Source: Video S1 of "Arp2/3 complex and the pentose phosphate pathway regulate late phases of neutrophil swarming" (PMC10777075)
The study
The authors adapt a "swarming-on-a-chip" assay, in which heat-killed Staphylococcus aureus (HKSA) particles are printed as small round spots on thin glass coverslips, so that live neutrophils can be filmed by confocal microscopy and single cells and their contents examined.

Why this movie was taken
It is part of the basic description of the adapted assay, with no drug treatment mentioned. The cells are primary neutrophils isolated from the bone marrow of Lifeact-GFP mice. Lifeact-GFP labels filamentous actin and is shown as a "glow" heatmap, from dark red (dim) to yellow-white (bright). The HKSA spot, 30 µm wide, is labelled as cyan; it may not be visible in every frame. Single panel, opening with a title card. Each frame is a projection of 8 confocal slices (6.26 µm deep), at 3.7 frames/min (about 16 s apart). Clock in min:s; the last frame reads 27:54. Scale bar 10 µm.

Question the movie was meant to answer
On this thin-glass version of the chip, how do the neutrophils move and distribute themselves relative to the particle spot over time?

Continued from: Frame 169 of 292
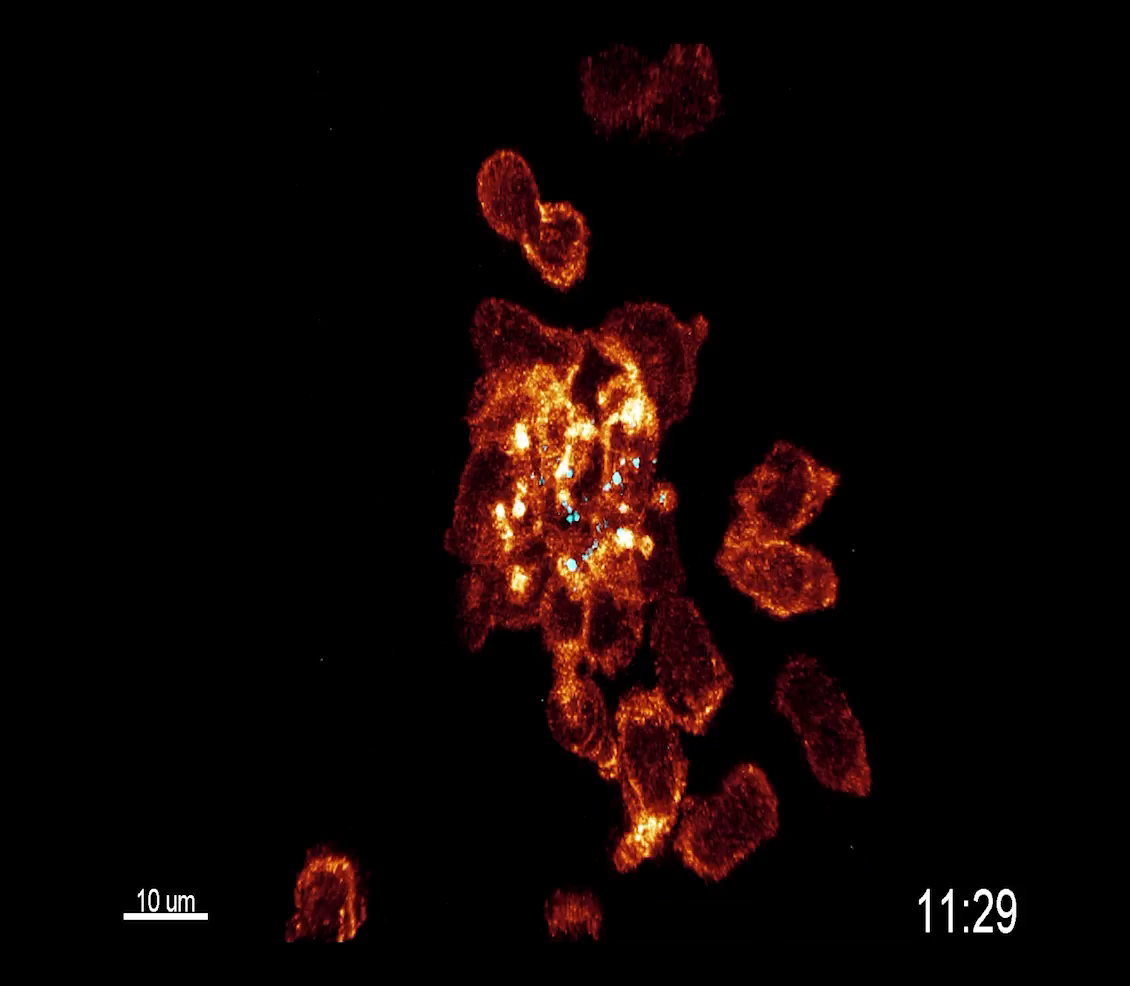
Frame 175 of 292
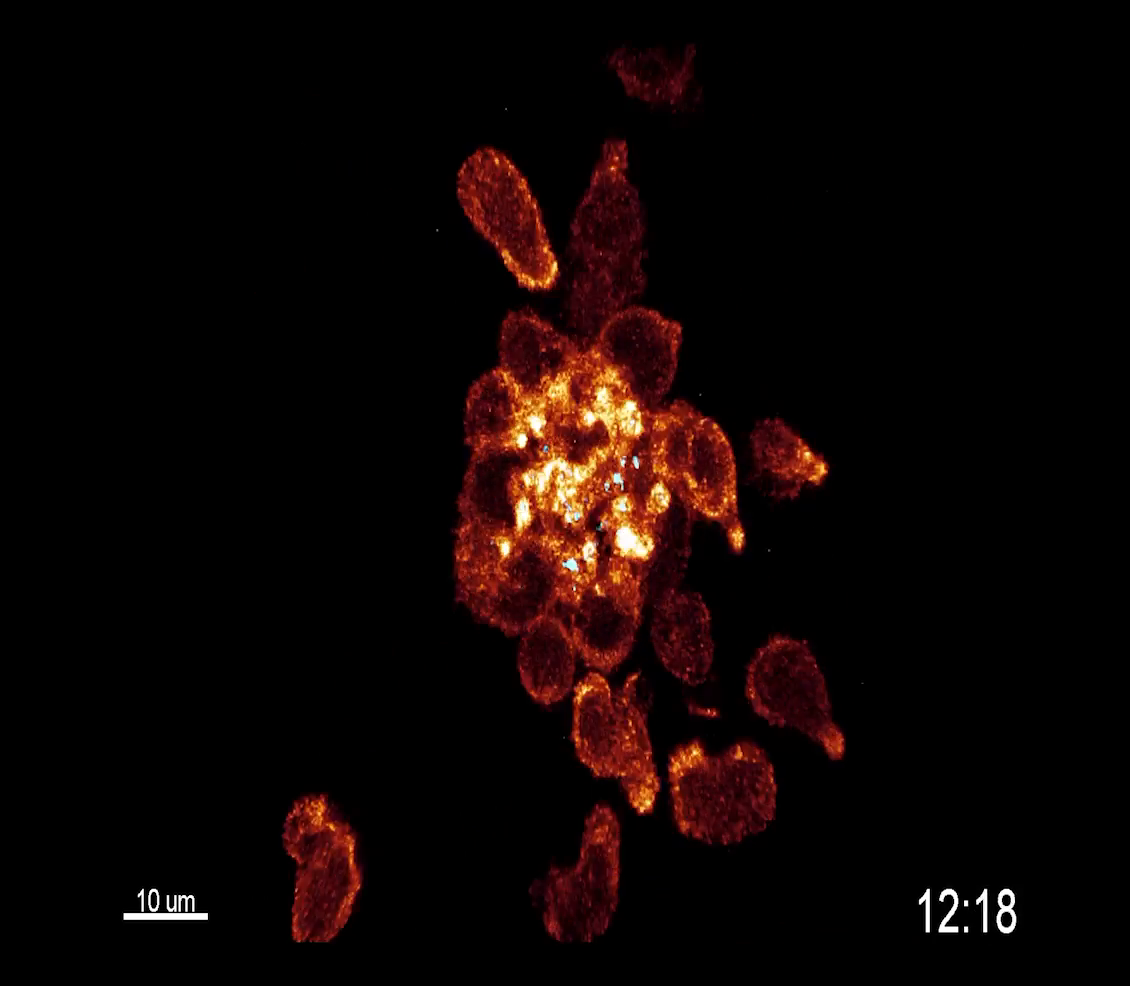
The neutrophils are organising into a rosette, with dim, rounded cell bodies outside and an actin-rich core over the particles. The remaining gap between cells closes, while Lifeact-GFP in the core intensifies and less particle signal remains visible. Inward-facing protrusions and phagocytic actin probably combine there, though stacked cells add brightness. The outlying particle's actin ring is now a bright focus without visible particle signal, consistent with continued uptake or masking.

Recruitment remains fast. One of the paired flank cells forms a knob-like, actin-rich uropod, covers about 13 µm in 49 s and docks; its partner lags. A dim newcomer travels a similar distance and reaches the rim, passing a nearly stationary neutrophil whose pinched waist smooths into one elongated body, perhaps because it is reshaping without finding a direction.

In the queue, one cell mainly retracts its rear while its neighbour splits its front into two actin-rich lobes, perhaps because crowding blocks a direct path.

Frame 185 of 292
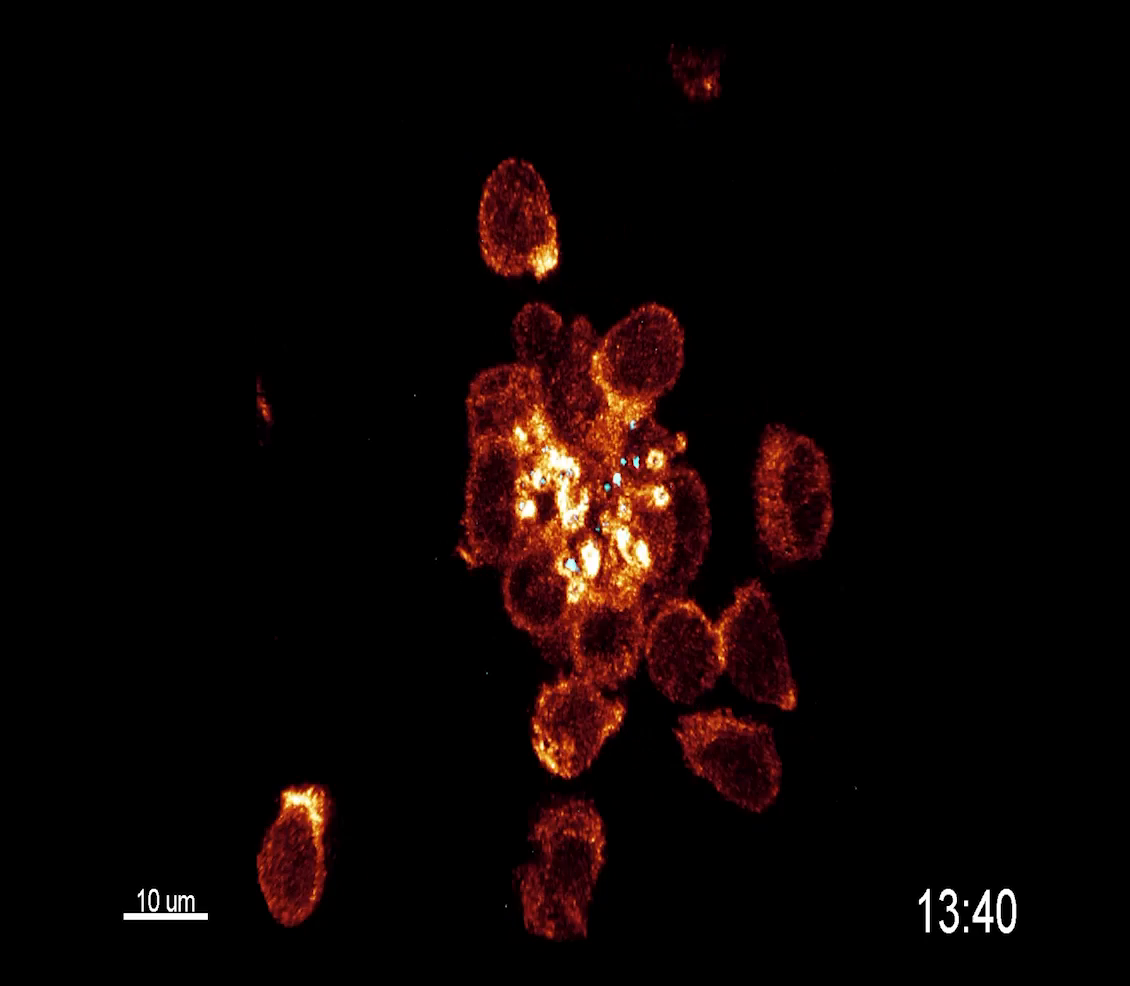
Recruitment is slowing outside the swarm while its members consolidate contact with the particles. The dim newcomer retracts its tail into the rosette, the docked knob-tailed cell is drawn into the crowded edge by 13:08, and a small rim cell apparently slides beneath or between its neighbours.

Inside, the broad Lifeact-GFP glow recedes over the upper core and leaves more discrete foci and rings, including two clear rings at one flank. Actin is probably being lost from spent protrusions while persisting around captured particles. Several particle signals remain in place, so this region is not yet cleared.

Outlying neutrophils stay polarised but gain little ground: two keep actin-rich swarm-facing ends yet stall, and the lagging flank cell replaces its uropod with a broad swarm-facing side without net advance. Another covers only about 6 µm in 82 s before meeting a neighbour, where actin brightens at the contact. Crowding can explain that one; a weakening cue or desensitisation might explain the free cells.

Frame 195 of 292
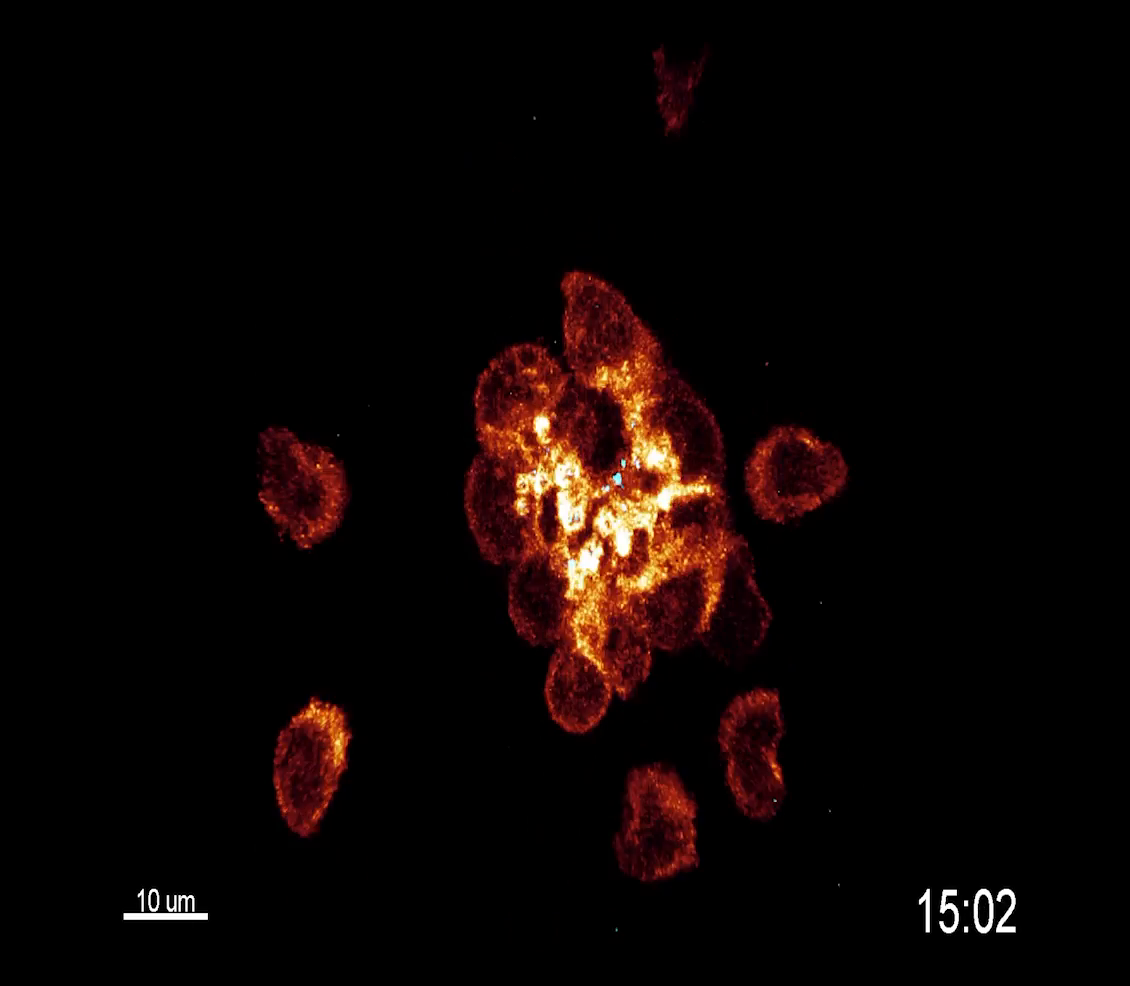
The swarm resumes taking in neutrophils and becomes more compact, so the slowdown I noted was at least partly a pause, not a general loss of attraction. The stalled neutrophil above the rosette covers about 8 µm by 14:30, loses its small actin-rich tip and docks by 15:02. The touching pair at the opposite flank presses into the rim, keeping actin along their shared contact. Below, a neighbour extends an actin-rich front into the swarm while its cell body rounds up outside.

Guidance remains uneven. The other stalled cell advances about 7 µm in 82 s and a newcomer enters from beyond the field, but two free cells reorganise their actin without net approach, and another first moves sideways, then inward. Crowding or local differences in attractant probably contribute.

In the core, Lifeact-GFP spreads again between discrete foci, probably from newly inserted fronts plus phagocytic actin. Visible particle signal shrinks mainly to one small group, consistent with uptake or masking by overlapping actin.

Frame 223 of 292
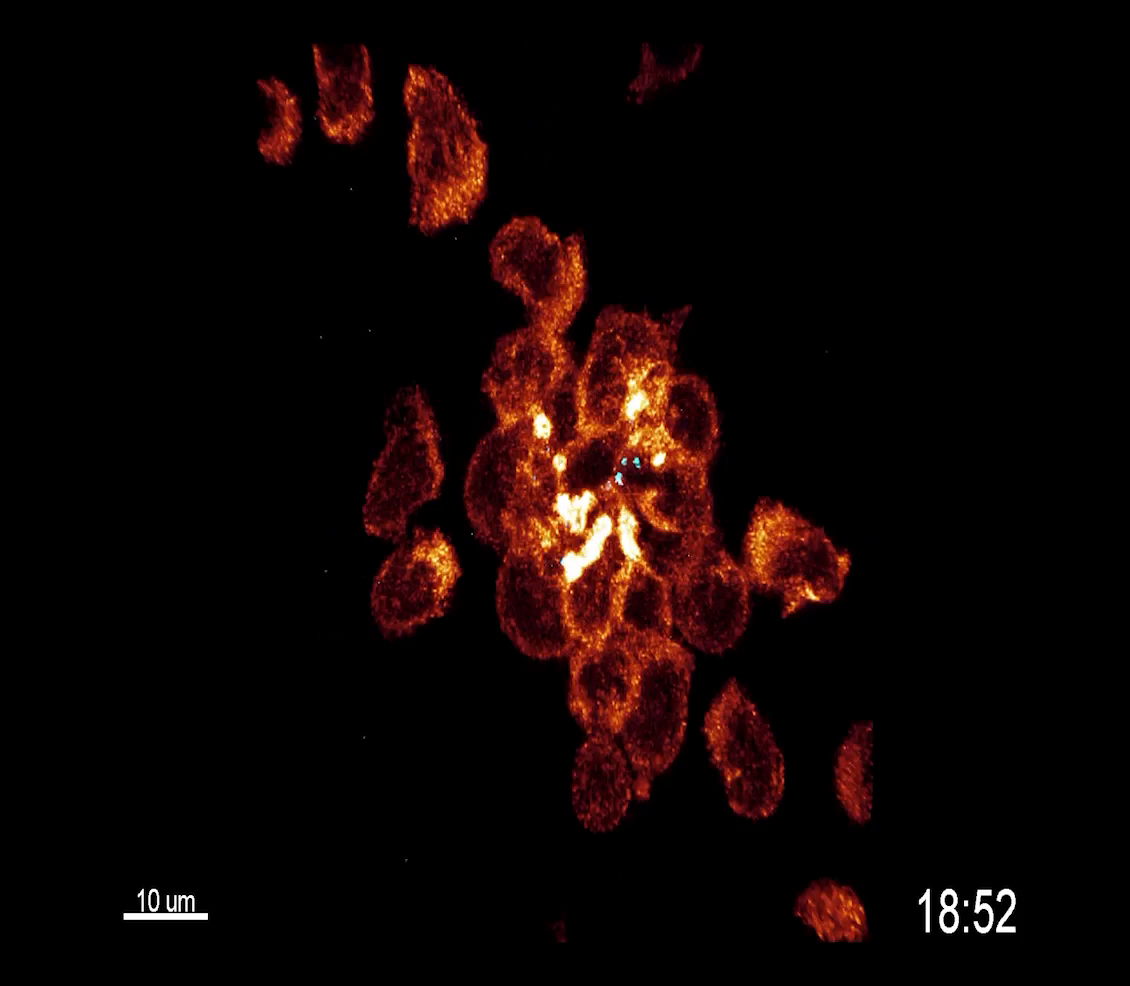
The swarm now grows outward by adding neutrophils behind neighbours that already occupy the target. The free cell on one flank docks by 15:52. Below, two more join in turn, the second stretching into the rim cells at 18:03 and then rounding up. Opposite, a cell approaches by roughly 15 µm in 3 min and docks behind a rim cell, with three others following. This column suggests a diffusible cue, probably released partly by swarming cells, because late arrivals no longer need particle contact to stop and stay.

Approach still varies. One outlier nears steadily behind an actin-rich front, another nearly reaches the rim and then turns along it, and a third gains no ground, so local guidance or responsiveness differs.

In the core, diffuse Lifeact-GFP recedes and ring-like foci give way to dense, elongated actin bands by 18:52, perhaps crowded phagocytic actin or compressed cell contacts. A few particle signals persist nearby over dim cell interiors, whether engulfed or merely covered, so full clearance is not shown.

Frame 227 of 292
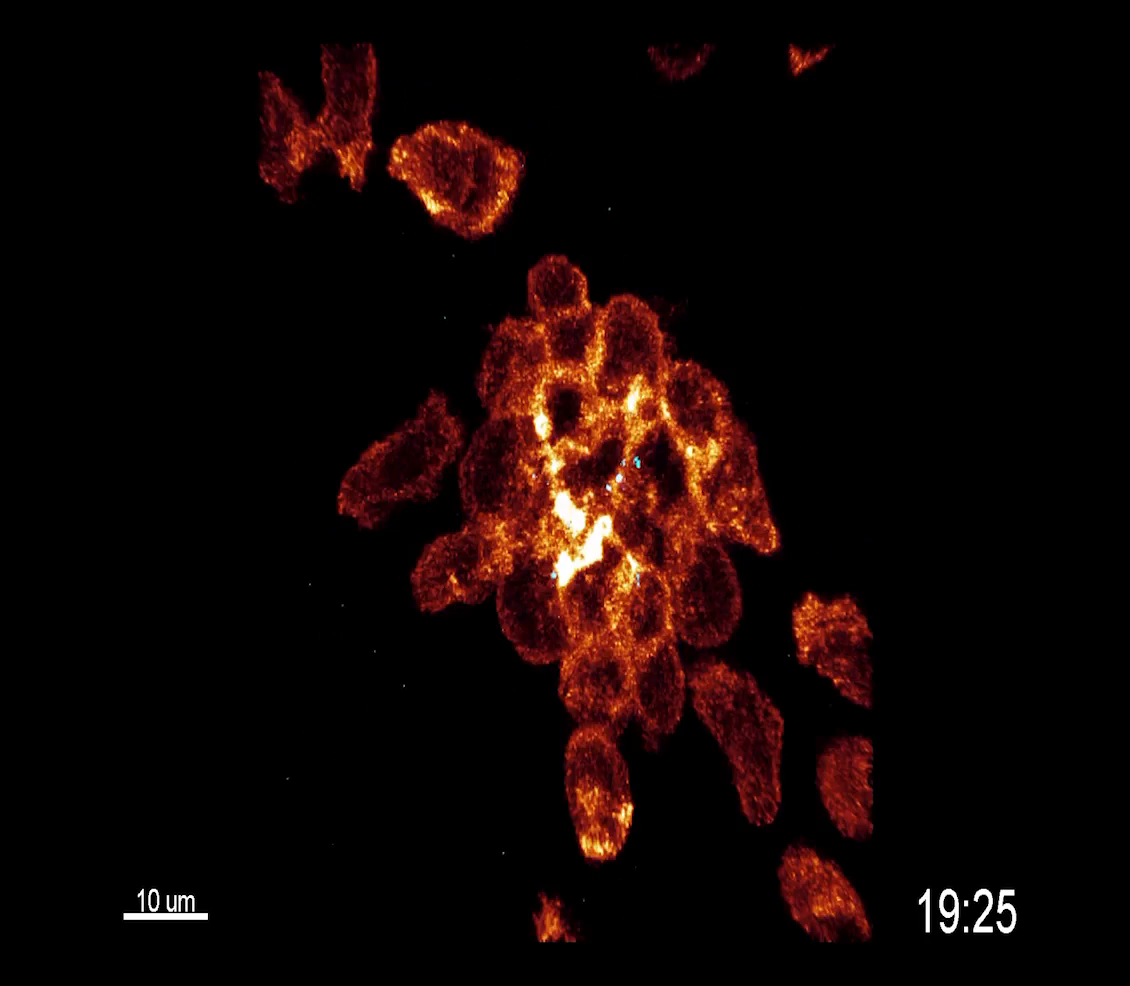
The swarm gains neutrophils on three sides while some of the actin in its core is rapidly turned over. By 19:25 the flank cell that approached behind an actin-rich front docks, and its front fades into the contact. A cell opposite probably crosses about 10 µm in 33 s and spreads along the rim, its tail still pointing outward. The cell that led the upper column rounds up in place, and another near the lower rim stretches its front until it almost touches. Recruitment is therefore still strong.

Docking may not be final: the outermost cell below elongates away from the swarm and builds actin at its outer end. This could be a contracting uropod or a new front turning away.

In the core, one of the dense Lifeact-GFP bands largely disassembles within 33 s, while two persist. The space it filled shows no particle signal, so that band was not simply hiding particles that stayed in place. Faint specks appear just past its vanished end, in an area that was not actin-bright before, perhaps shifted there by a moving cell. The main visible group of particles stays where it was.

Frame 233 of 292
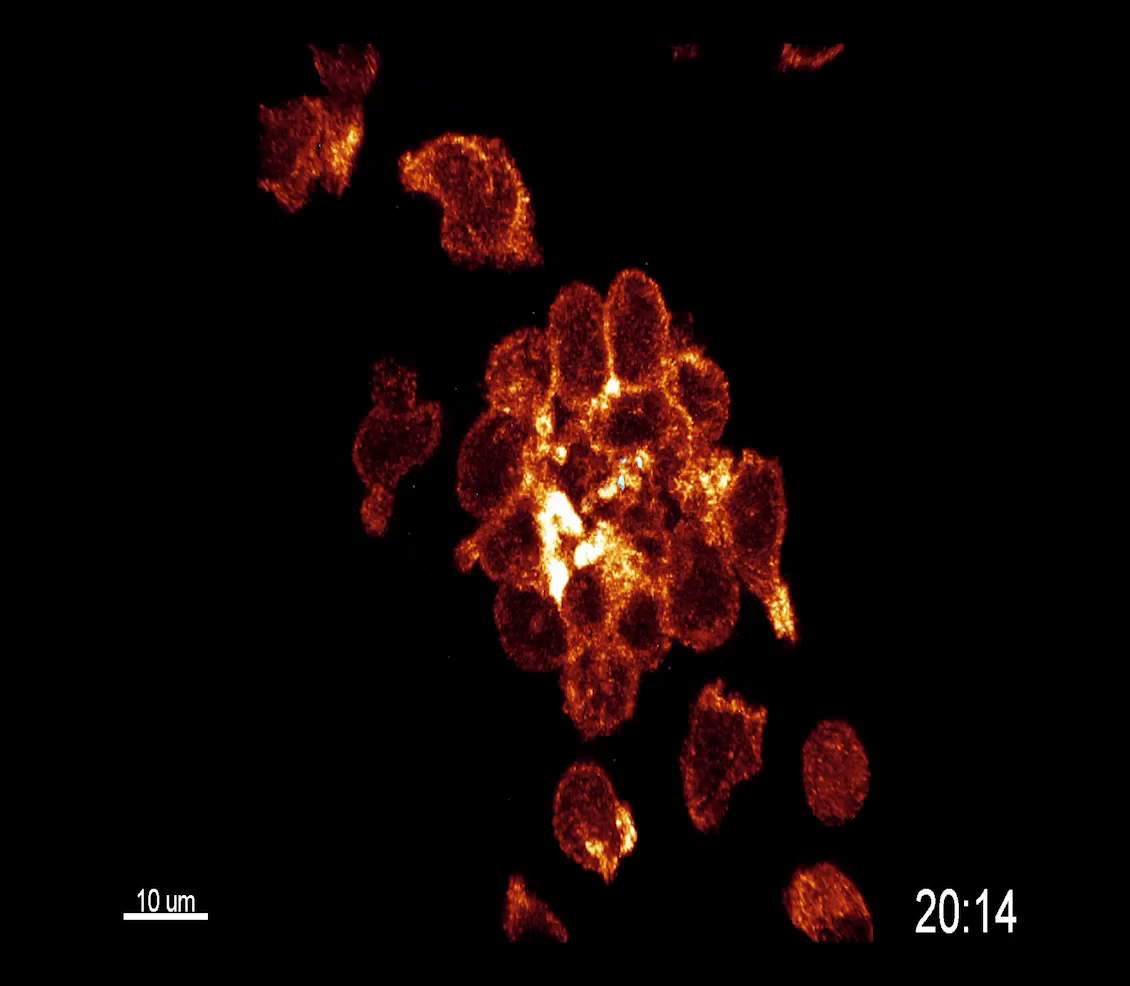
The swarm now both gains and loses neutrophils, while its rim packs more tightly. A cell from the field's edge, the likeliest identity, extends onto the rim by 19:58, its front advancing about 10 µm in 33 s. By 20:14 it rounds against its neighbours, leaving a narrow, actin-rich tail, probably a contracting uropod. The cell at the apex slots in beside its neighbour, and the recently docked flank cell is pulled inward, its outer end shrinking to a knob.

The outermost lower cell separates, opening a gap of roughly 2 µm, so docking is reversible. Its actin remains at the narrow outer end, leaving it unclear whether that end leads or merely retracts. The nearby cell that I described as almost touching withdraws its front, then builds a ragged, actin-rich edge facing the swarm; crowding or local cues may have delayed its entry.

In the core, actin builds over the last visible particle group, whose signal nearly vanishes at 19:58 and partly returns at 20:14. Overlying actin can therefore hide particles without removing them, and the bright bands keep changing shape as turnover continues.

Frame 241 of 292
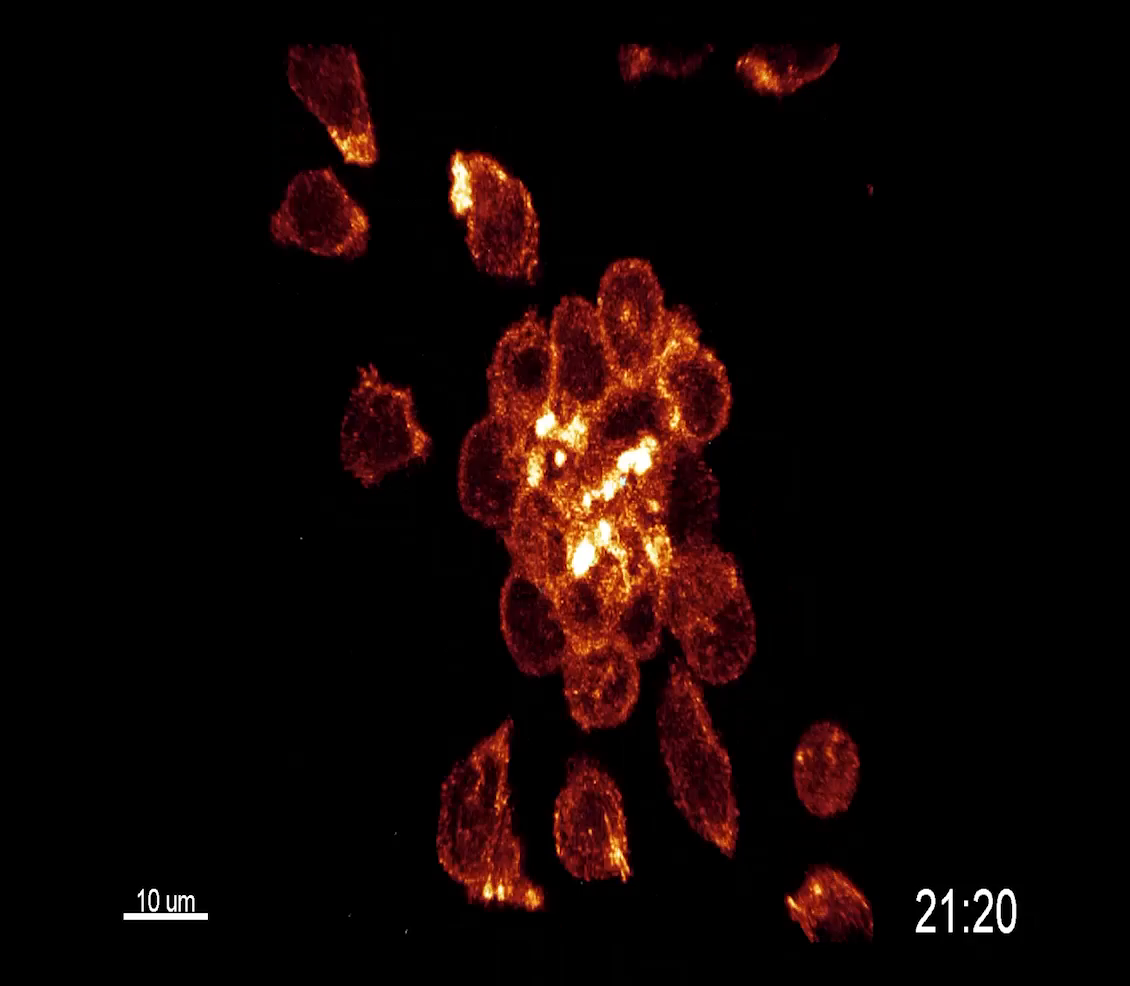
The swarm finishes pulling in its newest rim member while more neutrophils close from outside. By 20:47 that cell's narrow, actin-rich tail has shortened to a knob, and by 21:20 it is gone, as expected for a retracting uropod. The strong actin near its contact fades too, although overlap hides exactly where the cell settled.

The ragged-fronted neighbour pauses, then narrows and extends about 4 µm in 33 s, its tip reaching between rim cells. Another entrant sends a pointed front about 10 µm inward in the same time, leaving actin-rich foci at its rear. Above, a neutrophil retracts its rear and concentrates actin there, with little frontal gain. The detached lower cell stays close, its dim end facing the swarm, so its outer actin was more likely a uropod than a front turning away.

In the core, much of the brightest band disassembles while actin builds over the last visible particles. Turnover has shifted site, probably with renewed phagocytic activity, and again masks the particles.

